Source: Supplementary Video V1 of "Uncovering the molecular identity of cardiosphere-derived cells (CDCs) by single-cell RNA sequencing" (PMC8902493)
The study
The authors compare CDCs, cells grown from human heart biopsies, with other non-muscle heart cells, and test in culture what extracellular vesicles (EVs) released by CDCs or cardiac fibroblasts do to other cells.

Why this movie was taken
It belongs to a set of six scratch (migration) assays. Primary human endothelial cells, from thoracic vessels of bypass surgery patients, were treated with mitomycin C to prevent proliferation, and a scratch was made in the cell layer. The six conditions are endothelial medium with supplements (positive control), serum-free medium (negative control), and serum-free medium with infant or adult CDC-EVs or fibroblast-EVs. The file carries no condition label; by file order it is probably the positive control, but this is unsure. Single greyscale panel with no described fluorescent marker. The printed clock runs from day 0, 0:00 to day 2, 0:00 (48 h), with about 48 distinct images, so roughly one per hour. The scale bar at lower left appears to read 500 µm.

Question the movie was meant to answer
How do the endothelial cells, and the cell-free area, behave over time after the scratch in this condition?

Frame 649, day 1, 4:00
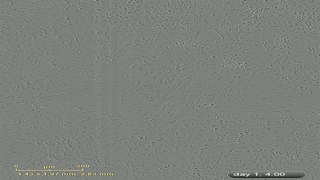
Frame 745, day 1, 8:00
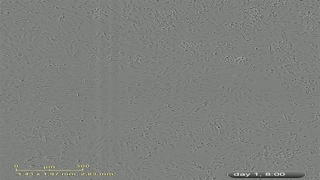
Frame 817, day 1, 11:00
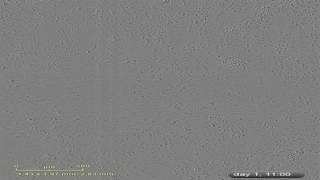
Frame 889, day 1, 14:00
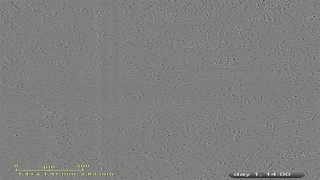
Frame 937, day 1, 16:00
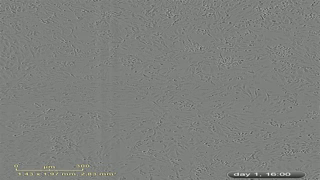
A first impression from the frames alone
Two neighbouring compact islands move independently after closure: one rocks back and forth while the other creeps steadily toward the former gap. By eye, the dense clump falls back about 50 µm by day 1, 9:00, goes forward again by day 1, 11:00, and reverses again more weakly, with a forward peak near day 1, 18:00-19:00 and a retreat by the end. The neighbouring island instead keeps moving toward the former gap, by roughly 100 µm from day 1, 1:00 to about 20:00, with little sideways shift. Because they do not move together, stage drift or a uniform pull-back of the layer cannot explain the clump's reversals. The note that directed drift all but stopped also needs a local exception. Inference: the joined layer is mechanically patchy, with local contraction-relaxation cycles or swirling flows, or the clump sits partly on top of the layer and is passed around by the cells below. Distances are eye estimates on a squashed, compressed image.

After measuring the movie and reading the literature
Two cell clumps drift differently after wound closure
In one well of human blood-vessel cells, after the scratch had closed, one compact clump wandered back and forth by about 50–70 micrometres while a neighbour about 0.2 mm away crept about 130 micrometres towards the old wound; the cause could not be tested, and ordinary wandering of a crowded cell sheet is enough to explain it.

In one well, after the scratch had closed, two compact islands on the upper side took different paths. The dense clump retreated about 70 µm from the former gap between hours 27 and 33, returned about 52 µm by hour 35, peaked again at hour 42 and retreated about 61 µm by hour 47, while also sliding about 75 µm sideways. Its right-hand neighbour, about 0.2 mm along the wound, moved 132-141 µm towards the former gap and stalled after hour 42-43. The tracker's error on pasted clumps is about 7 µm, and only one hour shows image drift, 8.7 µm, which was removed. The first reader's observation therefore holds for 1 clump and 1 neighbour; a third island, on the left, showed no net advance.

The cause is not settled. Two tests that my preferred account needed did not support it. A ring of layer around the clump, with the islands left out, failed to follow it in any of five intervals, though the signal is weak. And the comparison with a persistent random walk, which the clump does not exceed (range 78 µm against a median of 108, largest reversal P=0.09), would catch a real 14-hour rhythm of this size only 9% of the time. So rocking is neither shown nor excluded. The islands are also not cleanly independent: once the neighbour's trend is removed, its steps share the clump's sign in 5 of 5 intervals chosen from the clump, although the continuous correlation is weak (r=0.29, p=0.20). The neighbour's drift exceeds its own null only without correction for picking (P=0.026), and is ordinary against random tracker seeds.

What is supported is that stage drift or a uniform pull-back cannot give such different net paths, and that gapward motion persisted locally. Ordinary wandering within a crowded layer remains the simplest account (about 60%); contraction cycles and a clump moving on top of the layer stay open.

None of the other five endothelial movies closes its gap, so there is no replicate. The source paper measures cell-free area only. Confluent HUVEC on flat surfaces are already reported to move in all directions along swirling paths with only local coordination (PMC9120158). What remains new is two island paths in a single healed well, so I score it low.

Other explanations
1. Contraction-relaxation in a mechanically patchy layer (about 18%). For: 5 of 5 shared signs with unequal amplitudes; the random-walk test could not have excluded it (power 9%). Against: continuous correlations with the clump not significant, fewer than two cycles, no force data.

2. Clump on top of the layer, or moving by itself over it (about 15%, raised). For: bright, dense, changes outline; ring did not follow it, 0 of 5 (weak). Against: it advanced with the closing layer, 570 -> about 700 µm over h2-27. No depth information.

3. Outline change or tracker jumps (about 5%). For: the clump changes shape; the left island's h27->28 jump of -45 µm may be one. Against: 7 µm synthetic error, six settings agree, the reversals are visible.

4. Stage drift (about 2%). One 8.7 µm step only, removed.

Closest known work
Nearest: PMC9120158 (opened in passages). Confluent HUVEC on flat control surfaces moved in all directions with swirling-like trajectories over 24 h, coordinated only in local domains. Same: differently directed local motion in a confluent endothelial layer. Differs: nuclei tracked, no healed scratch, no compact islands, other vessel source. Left as new: only the two paths of compact islands after closure in one well.
PMC4268690 (opened in passages): vortices around divisions in an endothelial monolayer; here division was blocked by mitomycin.
PMC7075903 (opened in passages): corneal epithelial sheets and models, persistent uncoordinated motility plus elasticity gives swirl-like correlations; no wound or islands.
PMC7757824 (opening of abstract only): two-monolayer collision and spreading, swirls; mainly simulation.
PMC8902493 (source, opened): gap area only.

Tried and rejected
Hourly patch matching of islands: peaks mostly 0.1-0.5, too weak. Local velocity maps: noise, SD 22-34 µm/h. Ring-only flow around islands: did not follow the clump, low SNR; earlier reading that surroundings move with the islands withdrawn. AR1 null as evidence against a cycle: withdrawn as a discriminator, power 9%. Random-seed tracker null: roams, range 73-240 µm, median 141, so the right island's 150 µm range is not unusual against it. Large-window clump tracks in other movies: jumped between textures. The left neighbour as the 'second island': net -18 µm, does not fit the description. Among 5 other main-movie spots, correlation with the clump ran from -0.50 to 0.41. Not possible here: traction, inhibitors, depth, replicate closed wells.

